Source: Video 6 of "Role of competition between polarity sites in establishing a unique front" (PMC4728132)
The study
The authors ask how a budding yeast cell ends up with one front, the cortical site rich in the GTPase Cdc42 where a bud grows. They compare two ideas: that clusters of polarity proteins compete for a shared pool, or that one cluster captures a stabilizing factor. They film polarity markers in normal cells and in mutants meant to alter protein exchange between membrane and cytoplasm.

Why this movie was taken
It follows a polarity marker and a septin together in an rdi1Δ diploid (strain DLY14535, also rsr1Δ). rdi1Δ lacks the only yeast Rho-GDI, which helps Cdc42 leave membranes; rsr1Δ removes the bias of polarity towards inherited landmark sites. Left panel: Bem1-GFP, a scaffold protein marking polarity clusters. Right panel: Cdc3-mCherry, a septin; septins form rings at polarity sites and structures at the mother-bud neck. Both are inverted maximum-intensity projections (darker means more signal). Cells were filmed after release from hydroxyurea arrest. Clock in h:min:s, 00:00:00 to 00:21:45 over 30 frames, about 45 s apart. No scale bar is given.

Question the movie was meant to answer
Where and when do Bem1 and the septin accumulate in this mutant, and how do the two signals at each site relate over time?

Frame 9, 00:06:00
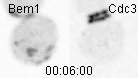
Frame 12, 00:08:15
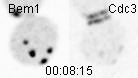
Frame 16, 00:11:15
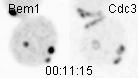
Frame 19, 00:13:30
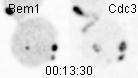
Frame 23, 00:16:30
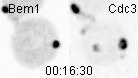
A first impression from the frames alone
Rank reversal: the first cluster to condense is eliminated first, and a later one wins. Seen: the central cluster is the first to become compact and intense (00:06:45-00:07:30) and the first with Cdc3. It then goes from saturated at 00:08:15 to gone at 00:10:30. The eventual winner, the upper flank patch, is still diffuse and weak at 00:07:30, strengthens abruptly by 00:08:15, and is alone by 00:15:45. Inference: simple competition for a shared pool, in which the larger cluster wins, does not predict this order. Noise, delayed negative feedback, local capture of a stabilizing factor, or a more favourable cortical position could reverse the ranking. Saturation means the central cluster's lead is certain in timing but not in peak amount.

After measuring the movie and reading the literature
Front-running polarity cluster vanishes; a later one wins
In one slow-exchange mutant yeast cell (the only clear case among seven movie cells scored), the polarity cluster that formed first and was strongest early on disappeared first, and one that had been much weaker became the bud site.

Limits first. This is one clear case among seven movie cells scored, all chosen by the authors. The tests the mechanism needs (unclipped 3D intensities, rank against fate in many cells, feedback removed in matched cells) could not be run from these files, and no simulation was made.

What is seen: diffuse Bem1 patches sharpen into four clusters. The lower central one is first to condense and leads every rival by peak and integral while nothing in the mother cell is clipped: 3483 against 1530 for the eventual winner at 6:00, 5232 against 1894 at 6:45. At 7:30 it leads at least 2.7-fold. By 8:15 all three leading spots touch the display ceiling; a clipping-aware fit keeps it about 1.8-fold ahead, which worst-case face-on versus edge-on projection could cancel. The two flank clusters together already exceed it then. It is overtaken by 9:00 and gone by 10:30. The winner had ranked third at 7:30. So the order is firm, the size of the lead at turnover is not.

The septin remark is right but thin: a faint first spot at the central cluster, overtaken by 9:00. The lower flank cluster had more septin than the winner from 9:00 to 10:30 and still lost, matching the paper's statement that septins do not protect losers.

What is untested: cause. The result challenges only the simplest deterministic pool competition. Overshoot and delayed negative feedback is my preferred inference, about 45%: the fall is abrupt, and other clusters dip, including the rdi1 cell in Video 7. Against it, the winner shows no sustained dip (clipped), the second loser declines slowly, the authors argue feedback matters little to competition, and a CDC24-38A rdi1 cell in Fig 10A seems to reverse as well, by eye. Noise among near-equal clusters is the main rival.

Other movies speak against generality. The larger cluster wins in Videos 2, 3 and the Bem1-CAAX cell of Video 7; Video 1 is a near tie; Video 4 is a weak, clipped reversal; the rdi1 cell of Video 7 switches leader early but keeps both.

Fig 7A Cell 2 appears to show this cell, without comment on rank. The nearest paper opened, PMC8116050, found 3 of 32 cells in which the larger Bem1 cluster shrank and the smaller grew. What remains new is one rdi1 cell whose early leader is eliminated first and completely. It is worth scoring in the authors' existing unscaled stacks, and no more than that.

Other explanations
1. Pool competition among near-equal clusters decided by noise or unseen differences, without feedback, about 30%. For: at frame 12 the three leaders are within about 2-fold; Fig 10A top row; U shows no dip. Against: C led U about 3-fold at 7:30 and fell abruptly; minimal models favour the larger peak.

2. Display or geometry, so that C never held more protein, about 15%. For: clipping, projection, face-on v edge-on, depth and deconvolution. Against: C leads in peak and integral in unclipped frames 9-10; modelled geometry costs at most about 1.8-fold. Formed first, lost first survives any scaling.

3. Flank advantage or cortical position, about 7%. For: the joint flank signal exceeds C at frame 12. Against: D on the same flank also lost; rsr1 deletion removes the landmark bias.

4. Septin as captured stabilizer, under 5%. Against: C had the first septin spot and lost; D had more septin than U in frames 13-15 and lost; the source reports septin does not protect losers. For: U has the most septin from frame 16 on, which may be consequence. Septin-GAP penalty on C is unlikely, as C gained the least lasting septin.

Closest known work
PMC8116050 (opened) is the nearest: Bem1 tracked at two sites in 32 cdc12-6 rsr1 CDC24-38A cells; 15 competition with the larger growing, 14 coexistence, 3 with the larger shrinking and the smaller growing. Same: the larger Bem1 cluster can lose ground. Differs: large cytokinesis-defective cells, feedback-reduced, read as possible equalization and not elimination of the leader.

PMC4728132 (source, opened): same cell, rank not discussed.

PMC3730058 (opened): septin-GAP feedback makes a Cdc42 cluster wane while a new one outcompetes it, but when exocytosis is compromised.

Howell 2012 and Kuo 2014: not opened; known only as cited in checks, and possibly closer still for oscillation.

Left as new: one rdi1 cell in which the early leader is eliminated fully and first, among four coexisting clusters.

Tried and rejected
Whole-cell bleaching or focus loss (background flat, others rise). C merging into another cluster (fades in place). Septin as the deciding stabilizer. Reading the persistent central septin ring as C's (it is L's). Tracking of D after frame 20 and C after frame 15 drifted to other signal, so those values were not used. Figure cells were judged by eye only. Tests not possible here: unclipped 3D stacks, a many-cell rank-versus-fate count, feedback perturbation; no simulation was run.

